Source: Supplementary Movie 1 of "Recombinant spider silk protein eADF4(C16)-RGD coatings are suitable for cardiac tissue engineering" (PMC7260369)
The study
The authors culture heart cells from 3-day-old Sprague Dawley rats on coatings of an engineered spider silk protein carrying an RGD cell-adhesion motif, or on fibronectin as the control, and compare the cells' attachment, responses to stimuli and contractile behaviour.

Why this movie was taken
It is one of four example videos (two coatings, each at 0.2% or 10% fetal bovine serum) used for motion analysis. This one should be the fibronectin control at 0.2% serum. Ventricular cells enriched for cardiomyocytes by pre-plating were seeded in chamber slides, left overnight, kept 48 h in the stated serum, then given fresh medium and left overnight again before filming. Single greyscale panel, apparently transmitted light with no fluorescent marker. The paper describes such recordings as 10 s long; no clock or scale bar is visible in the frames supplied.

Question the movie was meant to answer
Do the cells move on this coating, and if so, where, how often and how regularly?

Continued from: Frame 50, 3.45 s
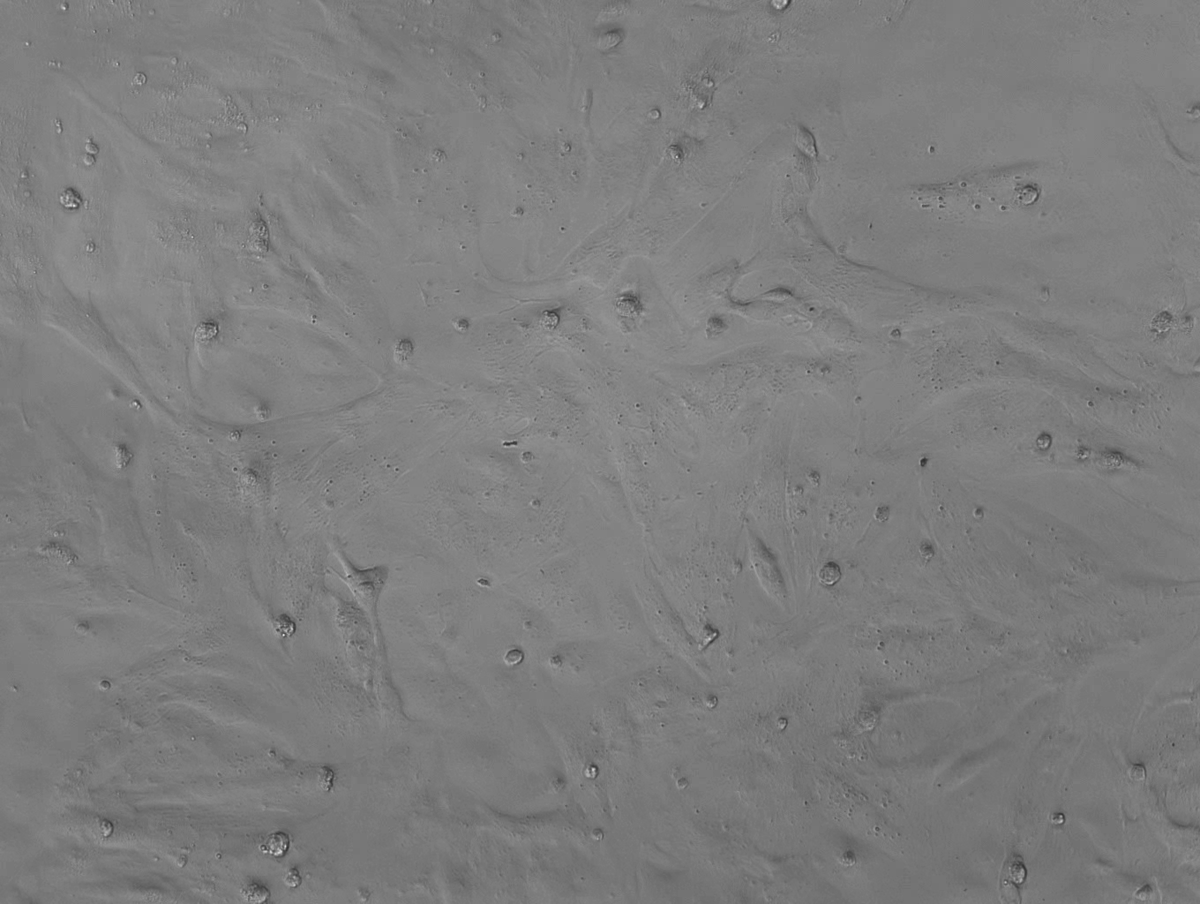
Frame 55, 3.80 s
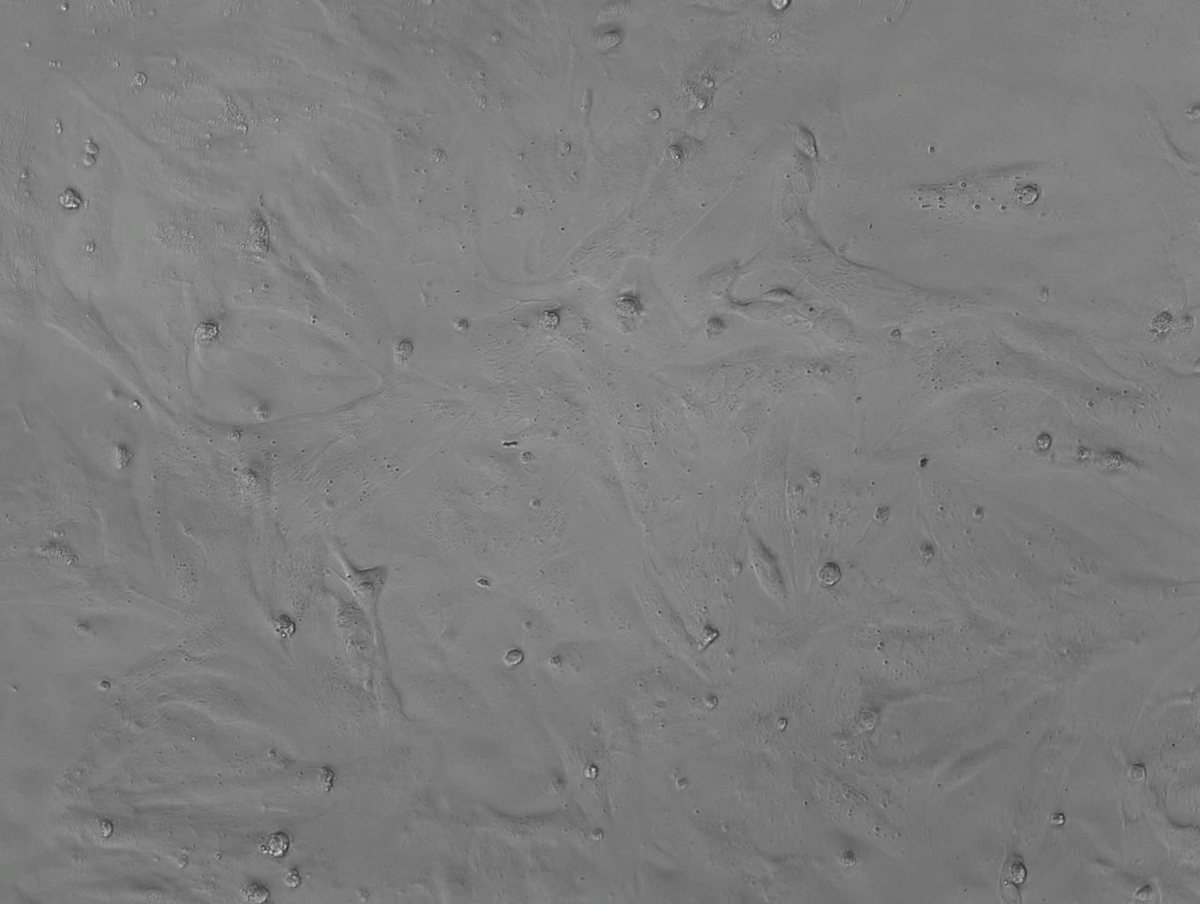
The sheet is back in diastole. Only about 5% of the beat's displacement remains by 3.80 s, and the granules, ridges and rounded bodies lie essentially where they did before it, so the cells shortened and relaxed without sliding or losing attachment. In relaxed cardiomyocytes generally, calcium is back in the sarcoplasmic reticulum or outside the cell, and titin and the adhesions restore resting length.

No patch shows a clear contraction of its own in this interval. Around the spindly, raised cell, the forked end, long tail and granular neighbour hold their resting positions, which act as a stable reference for the next shortening. A single field-wide beat gives no rate; it shows only that most of this field is contractile or mechanically linked to cells that are.

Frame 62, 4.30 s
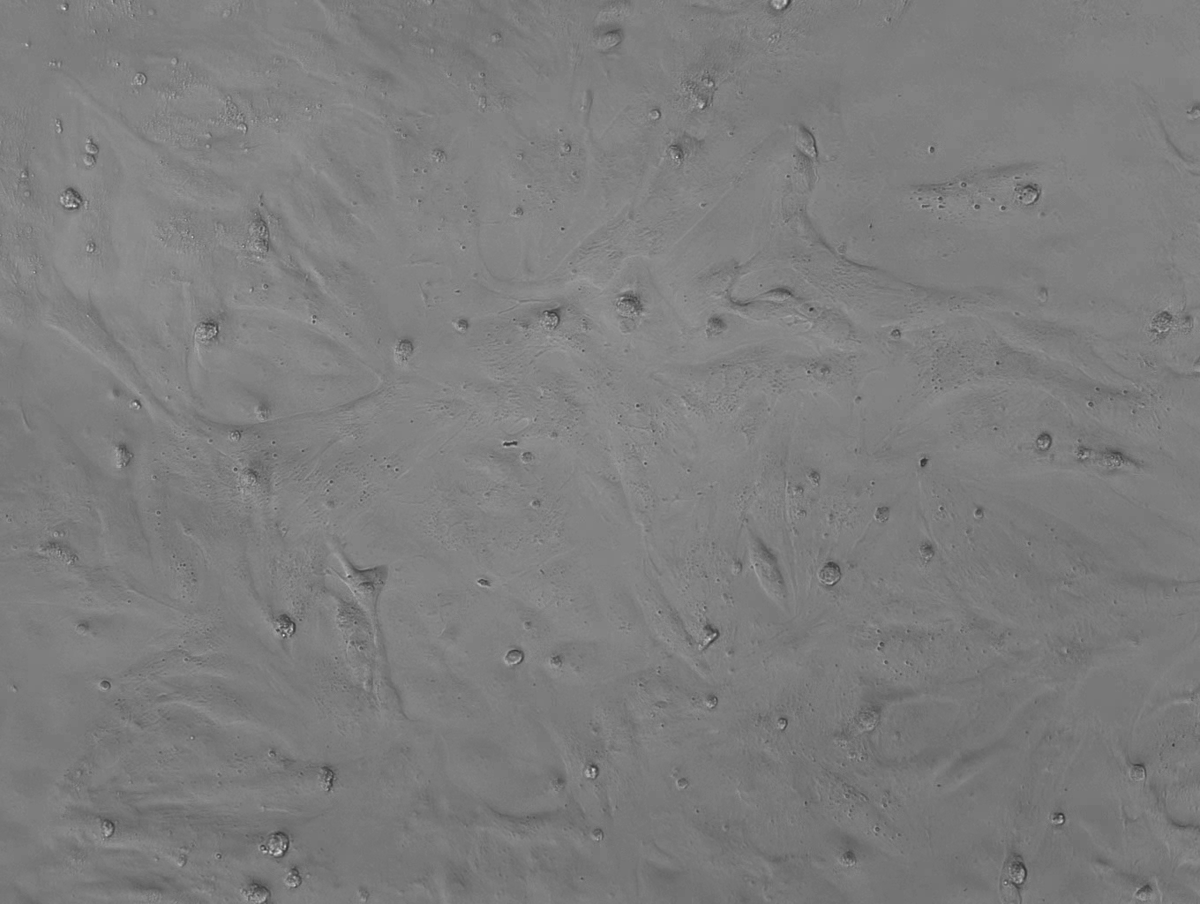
Most of the sheet stays in diastole, but the ridged strip that twitched alone at 0.85 s does so again, between about 4.2 and 4.3 s. The small rounded body is drawn toward the larger granular body by about 0.1% of the field's width, less than half as far as in the field-wide beat. The granules between them follow, and cells outside the strip do not.

The repeat in the same place and direction makes a local contraction more likely than drifting debris. The strip also took part in the field-wide beat, so it can probably be excited by its neighbours, yet does not excite them here. A few cells releasing calcium spontaneously between action potentials would do this. So would a small pacemaking group whose current is too weak to bring the many cells around it to threshold. A voltage or calcium reporter would be needed to choose.

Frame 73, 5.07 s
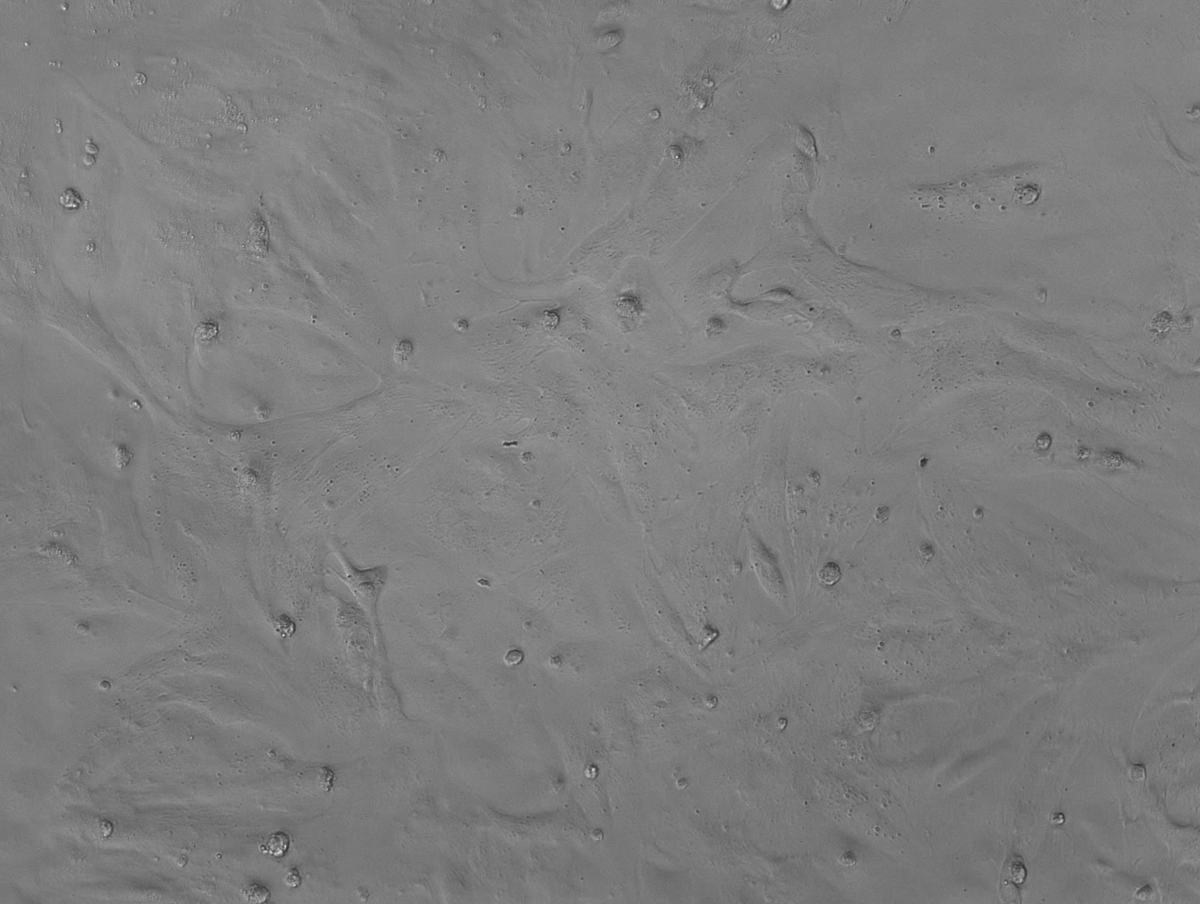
The ridged strip relaxes from its local twitch and the sheet returns to complete rest. The rounded body on the strip recoils quickly, regaining most of its resting place by about 4.5 s and the rest by 4.6 s, while no neighbouring cell takes up the contraction. This short, small event differs from the field-wide beat, whose shortening was held for about 0.4 s. That fits a brief, incomplete calcium release, although partial shortening against stretched neighbours could also limit it.

The long, overlapping cells running from the folded cell and the isolated, very flat cell keep their resting shapes to 5.07 s. The sheet has now been without a coordinated beat for about two and a half seconds since it began to relax at 2.6–3 s, as long a pause as the one that opened the recording. The diastolic interval is therefore long, and its length cannot be explained here.

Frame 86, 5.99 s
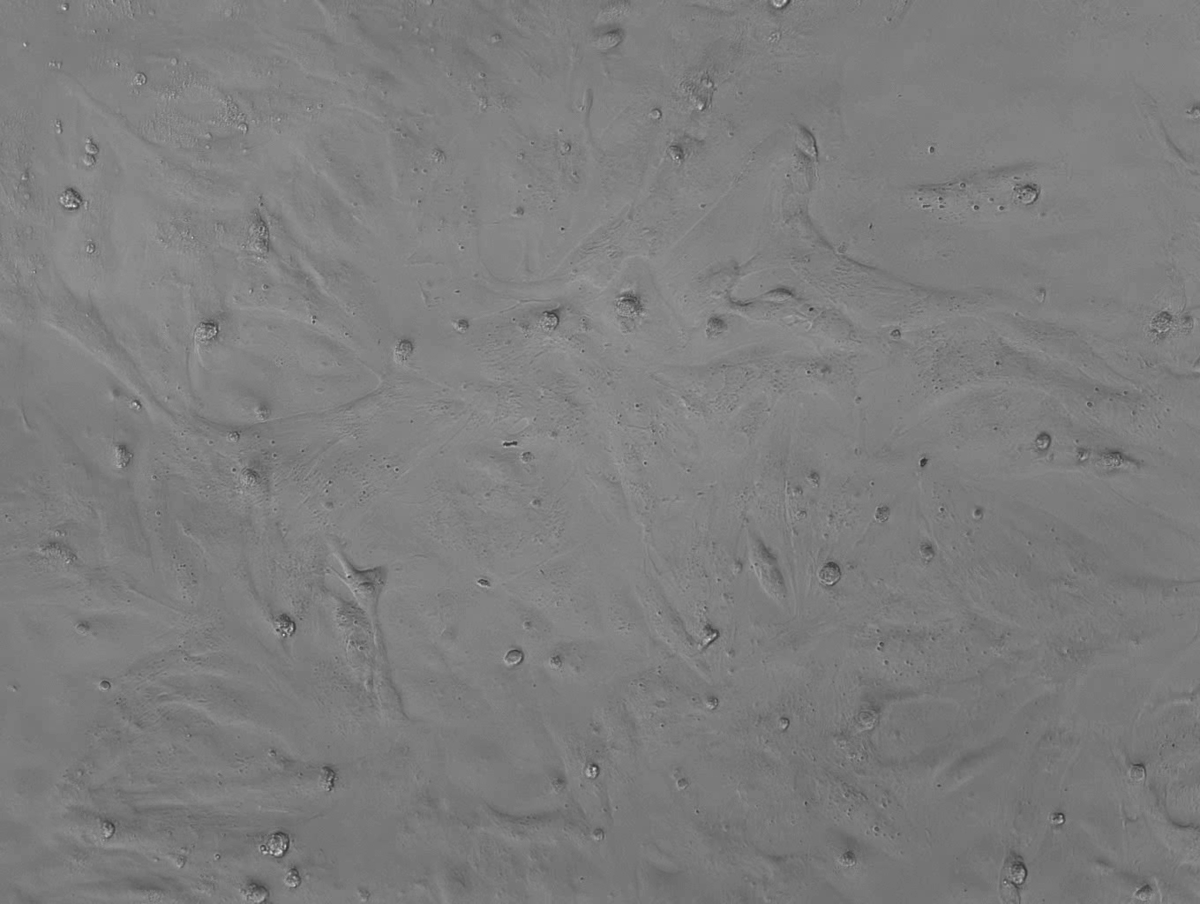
After a long rest the sheet fires its second coordinated beat at the very end of the interval. Displacement is at baseline until 5.9 s, then reaches about 60% of its full value by 5.99 s in a single frame step, again nearly simultaneously across the field. The same patches move in the same directions as in the first beat, so the same cells are shortening against the same anchors.

The half-rise points of the two beats are 3.6 s apart, equivalent to about 17 beats per minute if the rhythm were steady. One interval cannot show regularity. Cultures from similar rats have beaten at about 129 per minute [PMC3440323], so this is slow. Earlier in the pause, around 5.2 s, cells above the arched border shift very slightly and return, perhaps another local twitch that failed to spread, but it is close to the limit of what can be resolved.

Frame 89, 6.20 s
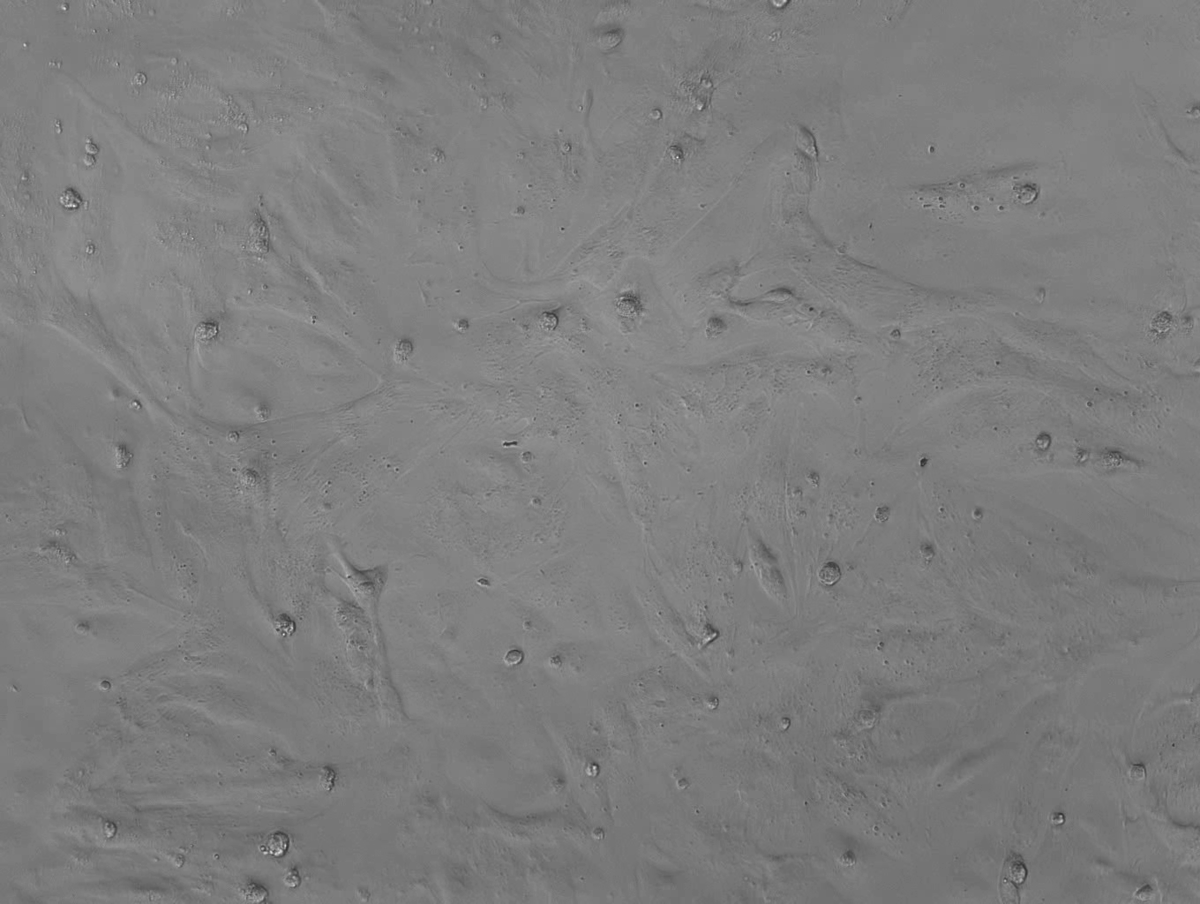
The second beat completes its shortening: displacement rises from about 60% to 96% of its maximum by 6.20 s. The dark granules in the ridged cell below the arched border are pulled along the cell as before, and the rounded bodies on the ridged strip draw together. The arched border itself keeps its curve and pointed tip, so it is probably pulled about equally from both sides or firmly held.

The pattern of pull repeats closely from the first beat, in both direction and extent. That is expected if one excitation reaches all the coupled cardiomyocytes and each then shortens along its fixed myofibrils. It also argues that drifting debris or a change in focus is not producing the movement. The largest pulls are still only a fraction of a percent of the field's width, so the cells work largely against firm adhesions.

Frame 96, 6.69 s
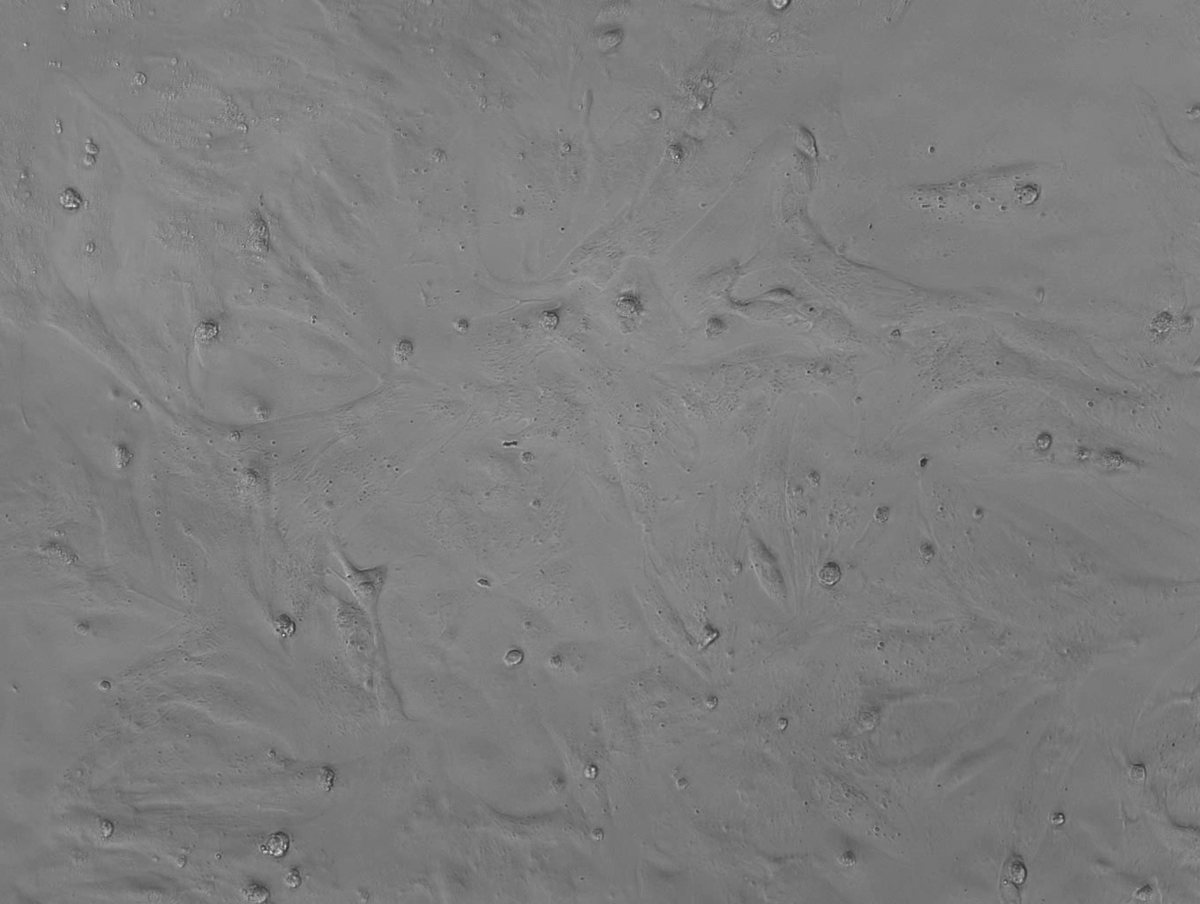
The second beat peaks at about 6.4 s and then relaxes. Displacement falls through its halfway point at 6.61 s to about 30% by 6.69 s, so the shortening lasted about 0.63 s at half height, close to the first beat. Granules, ridges and rounded bodies retrace their paths, as calcium removal lets the stretched neighbours and adhesions pull the cells back.

The order in which patches let go resembles that of the first beat: the isolated flat cell recovers early and the ridged cell below the arched border late. That repeatability suggests a fixed property of each cell or its surroundings, such as action potential length, calcium handling or mechanical load, more than chance. The arched border and the flat area it encloses move very little throughout, so they probably hold steady tension and take little part in the shortening.

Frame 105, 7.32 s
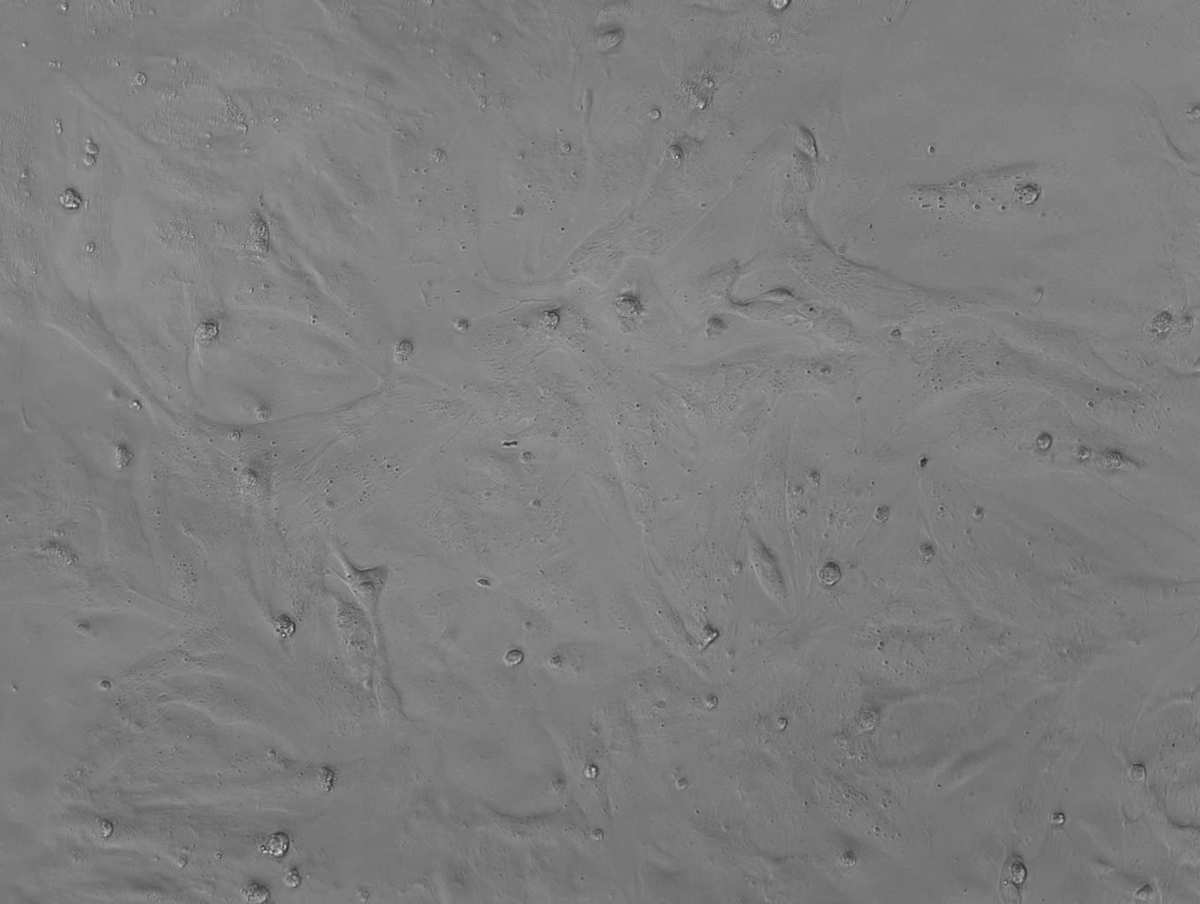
The sheet completes its slow return to rest after the second beat. The remaining displacement fades from about 30% to less than 10% of its peak by 7.32 s, again a fast recoil followed by a long tail. Calcium still leaving the myofibrils and the viscous recovery of cells and matrix would both produce such a tail.

Around the small spindle-shaped cell, the ridged granular patch settles back to its resting position, and the thin strands linking nearby rounded bodies keep their length. In the ridged cells toward the folded cell, the granular cytoplasm also regains its resting pattern. The cells have now gone through two complete cycles without any lasting change of shape, so their adhesions and junctions carry these small forces without giving way.

